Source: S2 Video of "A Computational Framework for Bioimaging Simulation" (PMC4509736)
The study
The authors build software that turns the output of spatial, particle-based cell models into synthetic microscope images, including optics, photon-counting noise and detector effects, so that models can be compared with real images.

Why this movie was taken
It tests two-colour imaging with the laser-scanning confocal module, using a model of the PTEN part of the chemotactic pathway of Dictyostelium discoideum. Red is PTEN-TMR (PTEN with a HaloTag-TMR label), which has a binding motif for the lipid PIP2; green is PH-EGFP (PH domain of Akt/PKB), which can bind PIP3 at the membrane. The model cell is a near-hemisphere on glass, 25 µm wide and 5 µm high, imaged through its middle region. Two panels sit side by side, one cell in each. They are unlabelled; the left is probably the simulation and the right the real cell, but this is inferred. Frame interval, total duration and scale are not given for the movie, and no clock or scale bar is visible in the frames supplied.

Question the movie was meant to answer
How are the red and green signals distributed in each cell over time, and how alike are the two panels?

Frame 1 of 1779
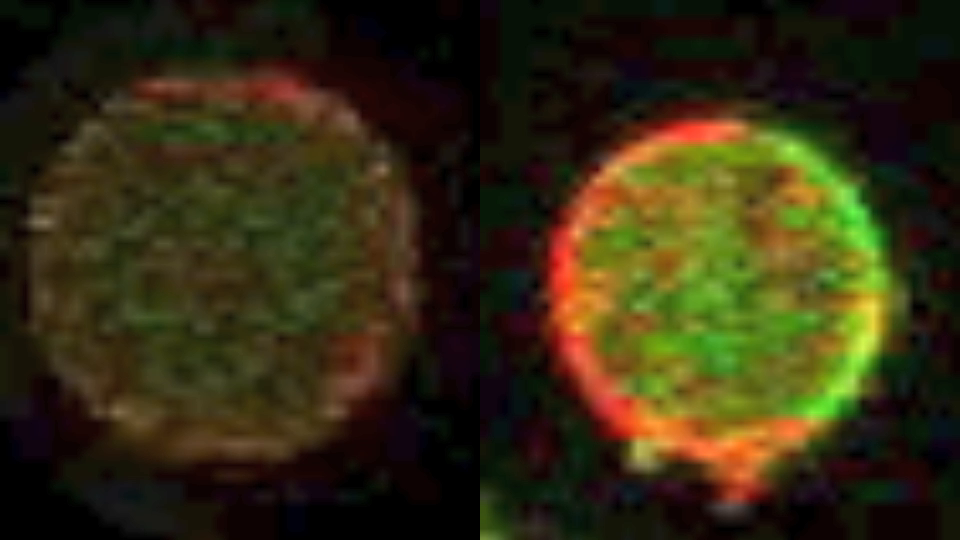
Dictyostelium sorts its membrane into front-like and rear-like zones using two lipids. From other work, PI3-kinase makes PIP3 from PIP2, and PTEN converts it back. PTEN docks through a PIP2-binding motif, so it promotes the lipid that holds it, while PIP3-rich membrane tends to lose PTEN. This mutual exclusion can break symmetry without an external gradient and produce travelling PIP3 domains. PTEN-TMR reports where PTEN sits; PH-EGFP reports accessible PIP3. The movie asks whether the modelled reactions, passed through simulated confocal optics, resemble a real cell.

The probable real cell is already polarised. PH-EGFP lines one arc of its cortex, marking a PIP3 domain, while PTEN-TMR occupies most of the remaining edge, including a small bulge. The signals overlap where the domains meet, perhaps because the lipids and proteins exchange there or because the optics blur the boundary. Both reporters also fill the interior, consistent with a cytosolic pool that can supply the membrane.

The probable simulated cell is less clearly polarised. Its rim carries mixed, weak signal with a few PTEN-rich stretches, and no distinct PIP3 arc; PH-EGFP is mostly interior. It may be at a different phase of the cycle, and its dimness could simply reflect display scaling. One frame cannot show whether either pattern moves.

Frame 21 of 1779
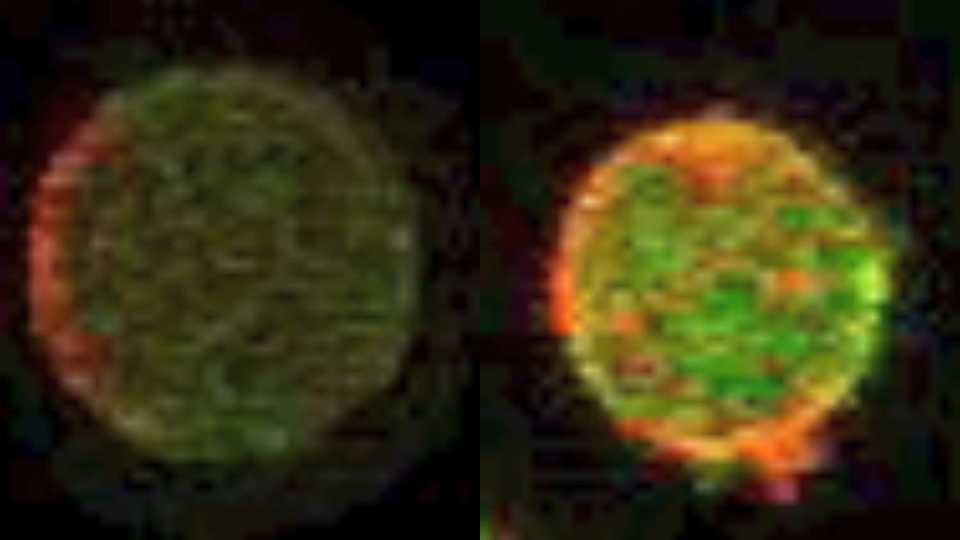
The modelled cell is already passing a lipid pattern around its edge. PTEN-TMR first covers the right side, base and much of the remaining rim, then leaves the upper right, followed by the rest of the right side and the base. It ends as one strong arc on the left. As PTEN leaves, PH-EGFP faintly lines the upper right and then the right and lower right (about frames 13 to 19), so PIP3 rises where PTEN is being lost. Rising PIP3 probably weakens PTEN binding, and less PTEN lets PIP3 rise further, so the loss feeds itself. The PIP3 pulse does not last on the cleared membrane.

In the probable real cell, the PIP3 domain shrinks from a long right-hand arc to a short patch, while mixed signal takes over its ends, consistent with PTEN dephosphorylating PIP3 from the flanks. PTEN also thins on the lower left, where a mixed rim appears, so the pattern is reorganising rather than PTEN simply advancing. The PTEN-rich bulge persists. Interior PTEN-TMR spots could be vesicles or dye aggregates.

Both patterns therefore move, but without matching phase or contrast.

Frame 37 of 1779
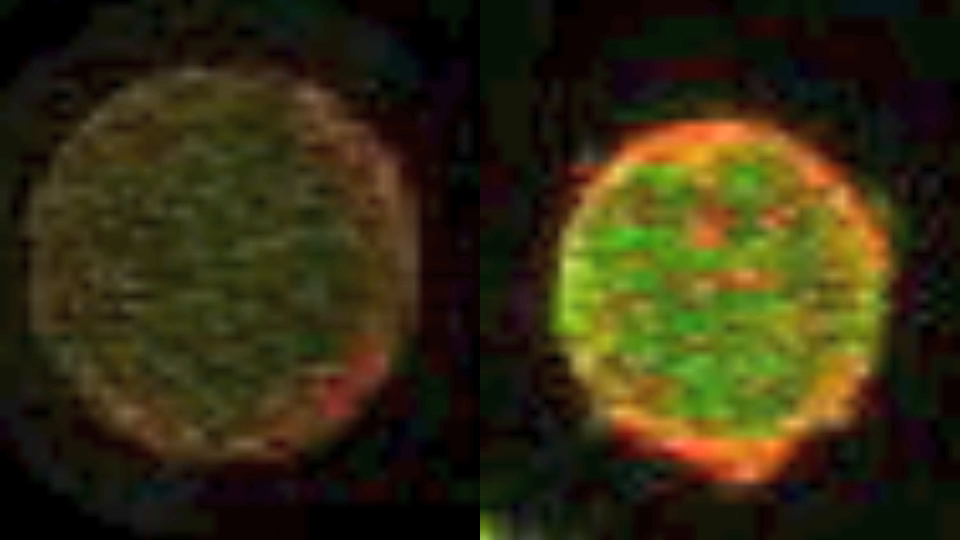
Both cells reverse polarity, because no stretch of membrane holds its lipid state for long. In the modelled cell, PTEN-TMR leaves the left arc by about frame 28, where PH-EGFP shows faintly for a few frames. The rim passes through a weakly marked state, and PTEN then returns on the right, which it had vacated earlier, and on the lower right and base. The old arc fades in place while a new one assembles opposite it, so released PTEN probably rebinds through the cytosol wherever the membrane can hold it again. PH-EGFP still forms no lasting rim domain there.

In the probable real cell, the right-hand PIP3 patch persists at first, then gives way to PTEN, while PH-EGFP lines the left edge where PTEN had been thinning. This fits a new PIP3 domain replacing the old one, although a wave crossing the unseen basal membrane could look similar. PTEN strengthens at the top and stays at the base, where the bulge flattens.

The alternation now looks alike; the strength and duration of the PIP3 signal do not.

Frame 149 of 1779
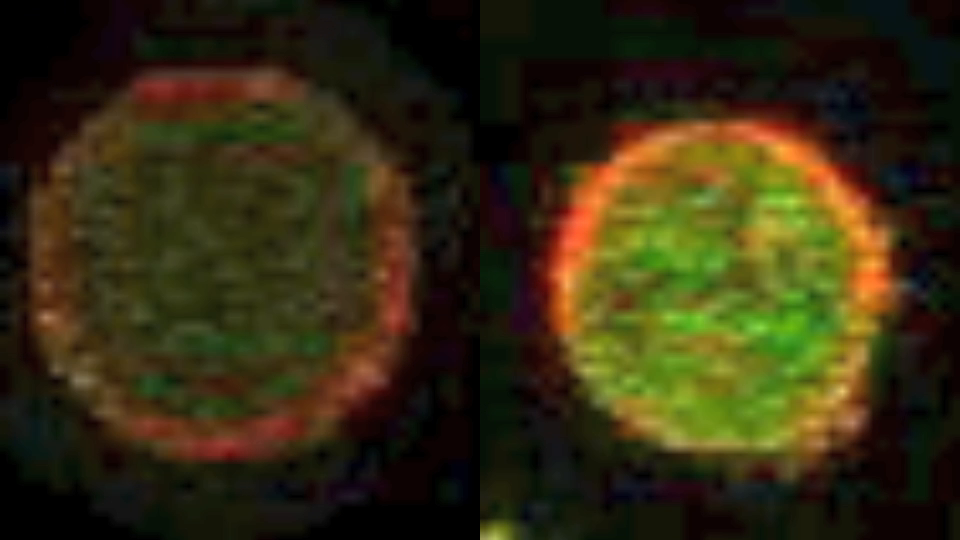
The modelled membrane runs as an oscillator. PTEN-TMR covers the right side and base first, reaches the left roughly ten frames later, clears in the same order and then rebuilds, three times over, which gives about 34 movie frames per cycle. Each clearing carries a short PH-EGFP pulse, first on the right and lower rim and last on the left. The pulse lasts only about 3 to 6 frames at any one place and coincides with the steep fall of PTEN; both reporters are then low until PTEN slowly returns. PIP3 thus rises as a brief front behind retreating PTEN, not as a domain that stays.

In the probable real cell, PTEN first reclaims the left edge and then holds it. PH-EGFP reappears at the lower right beside a small protrusion, and later the base loses much of its PTEN and carries mixed signal as the protrusion withdraws. PTEN probably erased one PIP3 domain while another arose elsewhere.

Both membranes alternate between the two states, but the model does so in a fixed order and rhythm, and the real cell shows neither here.

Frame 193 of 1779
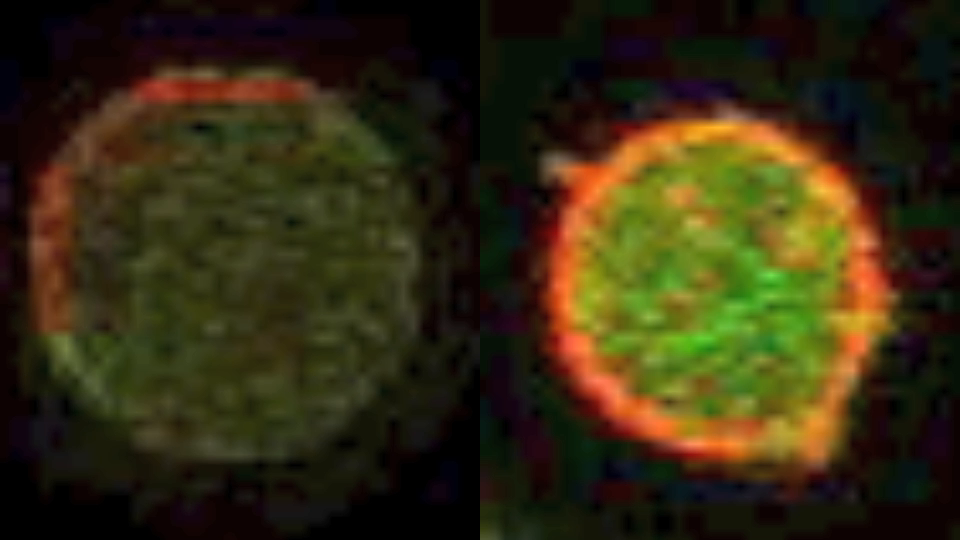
The modelled membrane completes one cycle and begins the next. PTEN-TMR moves from the right and base to the left and top, shrinks to a left patch, then returns weakly over most of the rim except the left. It strengthens on the right and base before appearing again on the left and top. Each time the right side clears, PH-EGFP marks it for a few frames, so the PIP3 pulse recurs with the PTEN loss. The cycle still lasts about 33 to 36 movie frames.

In the probable real cell, PTEN recovers at the base while the top loses it between about frames 150 and 170 and carries mixed, PH-EGFP-rich signal; PTEN then refills the top, leaving a nearly continuous PTEN rim. PIP3 is probably low along most of this edge. The lower-right protrusion regrows to a point with mixed signal around its base, so PTEN is not excluded there. An interior PH-EGFP-rich patch below the upper right persists, then dims; it might be a vesicle or out-of-plane membrane.

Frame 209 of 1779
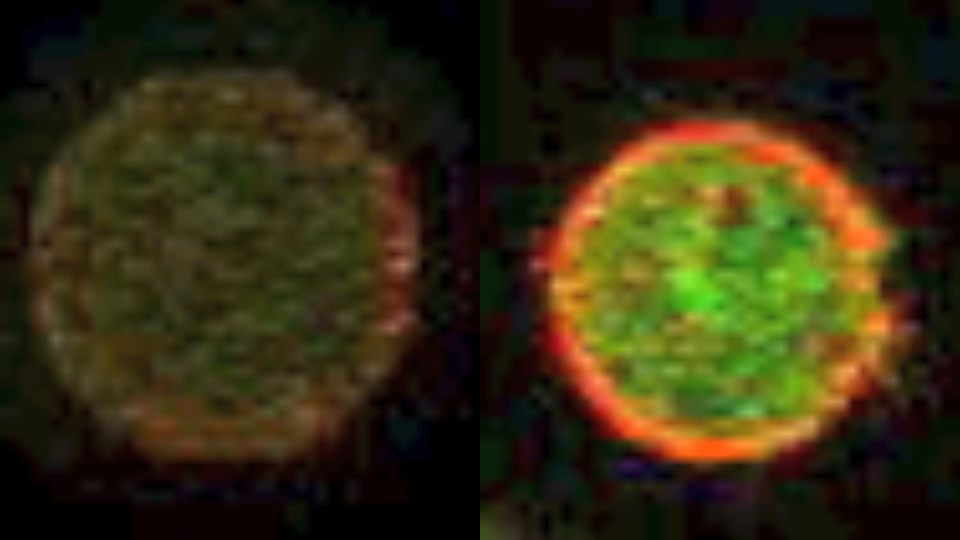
The modelled cell clears its PTEN domain from both ends, with PIP3 closing in from the flanks. PTEN-TMR shrinks from the left and top to an upper-left patch, bordered on each side by PH-EGFP. When the patch goes, PH-EGFP lines the upper left, then fades as PTEN returns weakly at the lower right, strengthens on the right and base, and finally spreads thinly around most of the rim. This suggests that PTEN loss starts at domain edges, where PIP3-rich membrane meets it, and that released PTEN rebinds on the opposite side. The order repeats the earlier cycle, and some direction can now be assigned: the boundaries converge.

The probable real cell keeps its nearly continuous PTEN rim, so it nucleates no large PIP3 domain. Its lower-right protrusion loses PTEN at the tip, carries mixed signal, then withdraws as the edge rounds and PTEN-rich signal refills it. Small bumps with mixed signal then form on the right, perhaps brief actin-driven protrusions or blebs.

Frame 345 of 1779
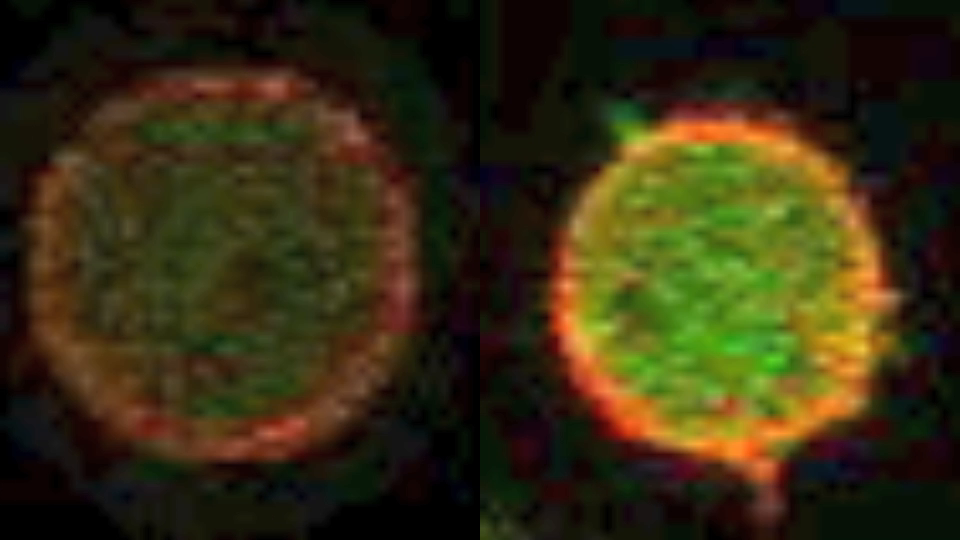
The probable real cell has resumed making PIP3 domains, ending its nearly continuous PTEN phase. PTEN-TMR first leaves the top, and this mixed, PH-EGFP-rich gap shifts toward the upper right before closing at about frame 230. PTEN next leaves the lower left and base, where PH-EGFP forms a strong arc until about 270. As PTEN refills there, a third domain ignites at the top and sweeps to the right side between about 298 and 316, covering some 65 degrees of the edge with PTEN closing in behind it. PIP3 domains can therefore travel as well as arise at new sites; self-reinforcing PIP3 at the front and PTEN recovery at the rear would explain this.

Its thin protrusions differ: one at the upper left is PH-EGFP-rich, whereas one at the base carries PTEN. The first could be a PIP3-driven actin extension and the second a retraction fibre, but neither is established.

The modelled cell repeats its cycle about every 33 frames. PTEN builds on the right and base, spreads to the left and top, and is cleared in that order, with a short PH-EGFP pulse following its retreating edge.

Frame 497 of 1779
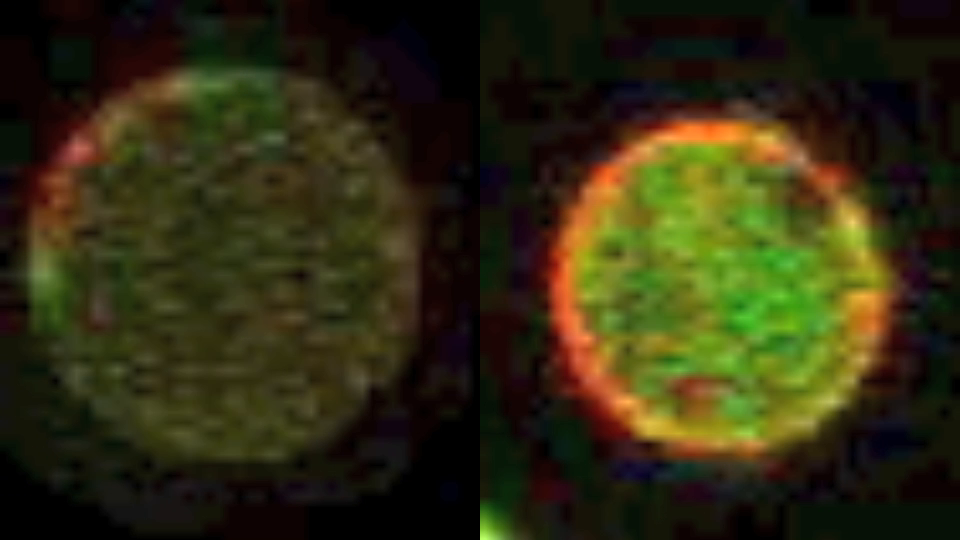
The modelled membrane keeps cycling, and the direction of its wave is now plain. As PTEN-TMR builds from the right and base toward the left, a short PH-EGFP pulse ignites on the right at its trailing end and chases it through the lower right, base and lower left to the left edge and top; one such trip takes about 25 frames (376 to 403). PTEN is already returning on the right before the left has cleared. From other work, bistable exclusion alone would hold a state, and repeated waves need an excitable or delayed negative step as well (PMC6203803, PMC6432713); the model behaves like the second case.

The probable real cell keeps PTEN on most of its edge and makes only local, short-lived PIP3 domains. PH-EGFP lines the upper right as the basal protrusion disappears; PTEN then refills there while PH-EGFP marks a left protrusion, which shrinks. Later PH-EGFP returns at the upper right and base, leaving mixed signal there as PTEN recovers. PTEN probably confines each domain.

A void near the right edge excludes both reporters; it could be a contractile vacuole or macropinosome, neither of which the model shows.

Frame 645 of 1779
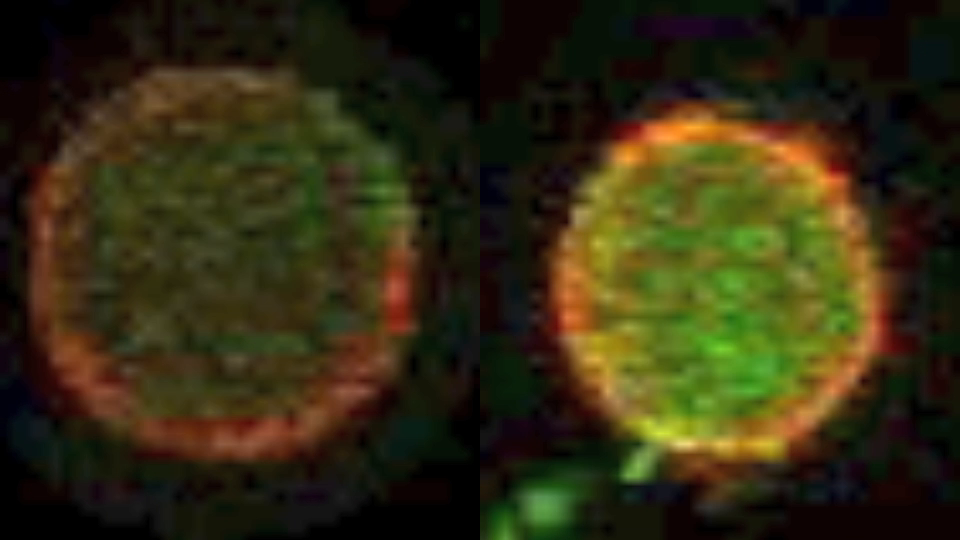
The modelled cell keeps time as an oscillator, with a cycle of about 33 movie frames. Each cycle runs the same way: PTEN-TMR rebuilds on the right and base, spreads to the left until most of the rim is covered, then clears from the right, leaving a left-sided domain that shrinks and disappears. A PH-EGFP pulse lasting a few frames passes along the edge with each clearing, and PTEN is already rebuilding on the right as the left empties. PTEN shuttling through the cytosol could couple opposite sides.

The probable real cell stays biased for longer. PTEN holds the left while short-lived PH-EGFP domains reappear on the right; one, near frames 520 to 540, slides from the right edge toward the lower right, close to a PH-EGFP-rich protrusion. By the end PTEN has refilled the right, and the upper left and lower left carry mixed signal, so the bias has weakened. A PH-EGFP-rich extension outside now meets the base; it may belong to a neighbour. The right-hand void has gone, consistent with vacuole discharge but not proof of it.

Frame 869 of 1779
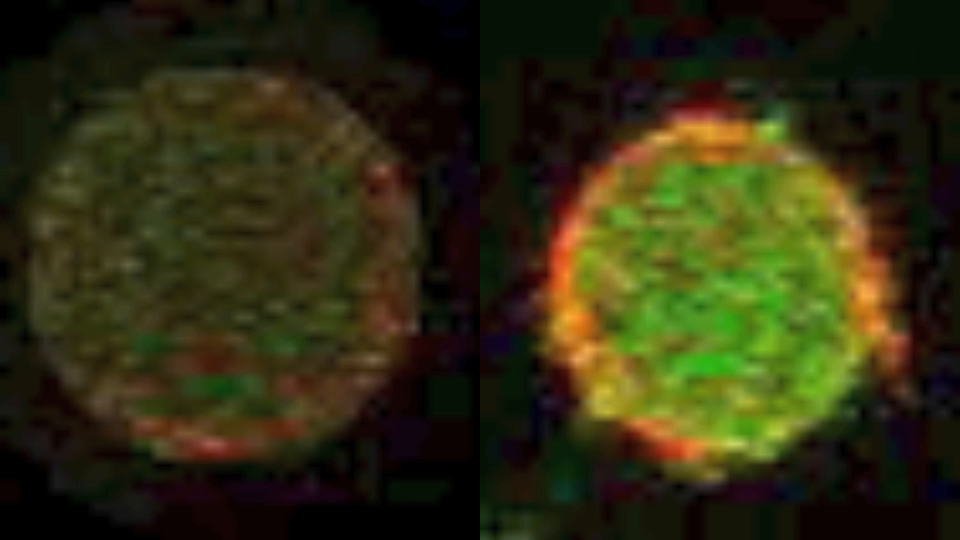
The probable real cell carries a PIP3 domain a long way along its membrane. A strong PH-EGFP arc first forms at the lower left (about frames 658 to 715), where the neighbour's extension had touched; contact might have triggered it, but mixed signal was already there. As PTEN refills that site, a new domain appears on the right and extends to the upper right. From about 739 it moves steadily down the right side to the lower right and base by about 811, roughly 85 degrees in 72 frames, while PTEN recovers behind it at the upper right. The signal is continuous throughout, so this is travel with PTEN closing the rear rather than separate ignitions. By the end it has faded to mixed signal, and a PTEN-rich projection trails from the right. A void reappears on the left and vanishes, so vacuole cycling remains plausible.

The modelled cell runs through about seven more cycles of 33 frames or so. PTEN builds on the right and base, reaches the left last, and clears with a brief PH-EGFP pulse that ends at the left and upper left.

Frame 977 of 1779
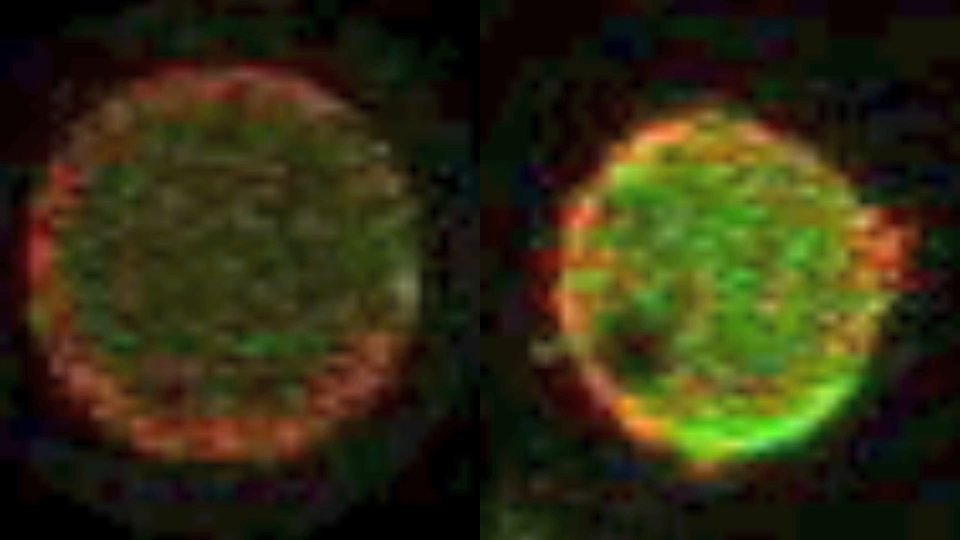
The probable real cell builds a new PIP3 domain at its base, quickly and against a mostly PTEN-covered edge. PTEN-TMR first refills the base, apart from a weak PH-EGFP patch at the lower left that lasts about 20 frames. A PH-EGFP-rich patch then brightens in the nearby interior. From about frame 949 PH-EGFP lines the base thinly while the top briefly turns mixed, and within some 30 frames it strengthens into a broad arc reaching the lower right. Positive feedback on PIP3, with PTEN displaced, would explain this growth. The interior patch could be a basal-membrane domain entering the optical section, but that is a guess. The right-hand projection stays PTEN-rich and thickens, so it is not a PIP3-driven front. A void on the left persists, drifting toward the base; this weakens simple vacuole filling and discharge.

The modelled cell completes about three more cycles, each close to 32 or 33 frames. PTEN builds on the right and base, spreads, then clears from the right, and the left domain shrinks to a patch that PH-EGFP closes on.

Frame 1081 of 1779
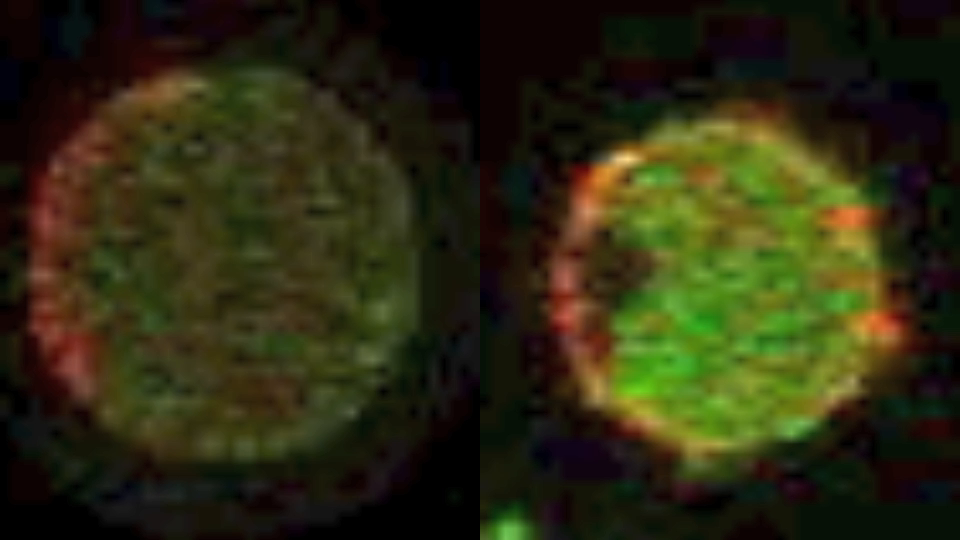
The probable real cell sustains one PIP3 domain for most of this interval, then loses it quickly. PH-EGFP keeps lining the base and lower right, while PTEN-TMR strengthens along the top and upper right. This is the stable, mutually exclusive arrangement that feedback on each lipid could hold. The domain barely changes position, so unlike the earlier travelling one it is held in place. At about frame 1075 the arc shortens, and within roughly ten frames it gives way to mixed signal. PTEN also weakens on the top and upper right, so it does not simply refill the lost domain; PTEN remains on the left and in two right-hand spots, one a projection. The void persists and moves back up beside the left edge, favouring a long-lived vacuole.

The modelled cell completes about three cycles over the same interval, with PTEN passing from right and base to left each time. The real domain, which lasts some 130 frames from its start, therefore outlasts about four modelled cycles in movie frames; nothing in the model persists that long.

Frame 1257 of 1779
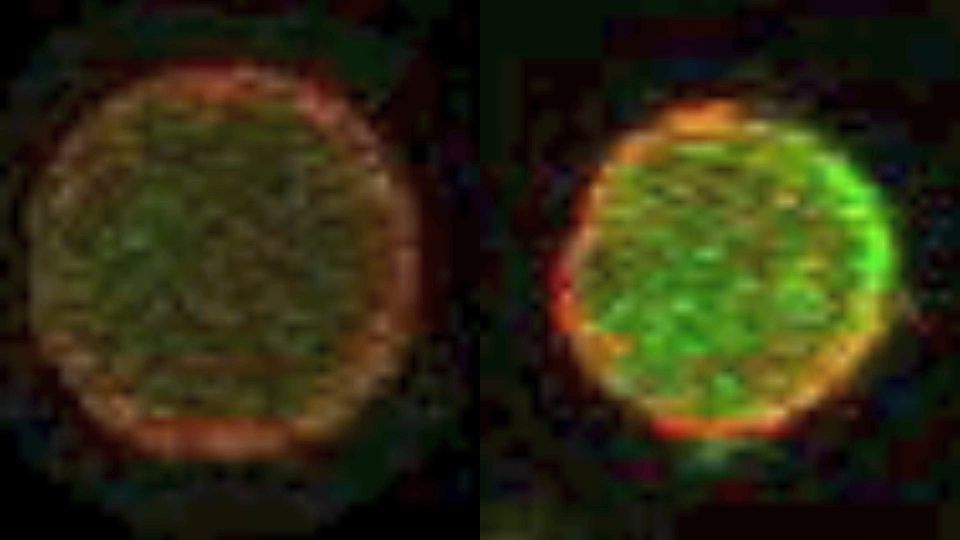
The probable real cell erases its last PIP3 domain, then builds another elsewhere. A short PH-EGFP patch first marks the top (about frames 1081 to 1099). PTEN-TMR then recovers along the top, lower right and right edge until the rim is nearly continuous, and the two right-hand PTEN spots disappear. From about 1183 the right edge turns mixed, PH-EGFP brightens at the upper right, and a strong arc extends down the right side while PTEN holds the left and base. PIP3 feedback that outcompetes local PTEN would explain this growth; the nearby interior offers no clear trigger. The left-hand void vanishes, returns and vanishes again, so repeated filling and discharge fits better than one static vacuole, though movement out of the optical section remains possible.

The modelled cell runs about five more cycles of close to 33 frames in the same forward order. Its PH-EGFP pulses are dimmer in absolute terms than the real arc, but measured against its own rim they rise almost as much, about 1.6-fold against 1.7-fold; the larger difference is that each lasts only a few frames.

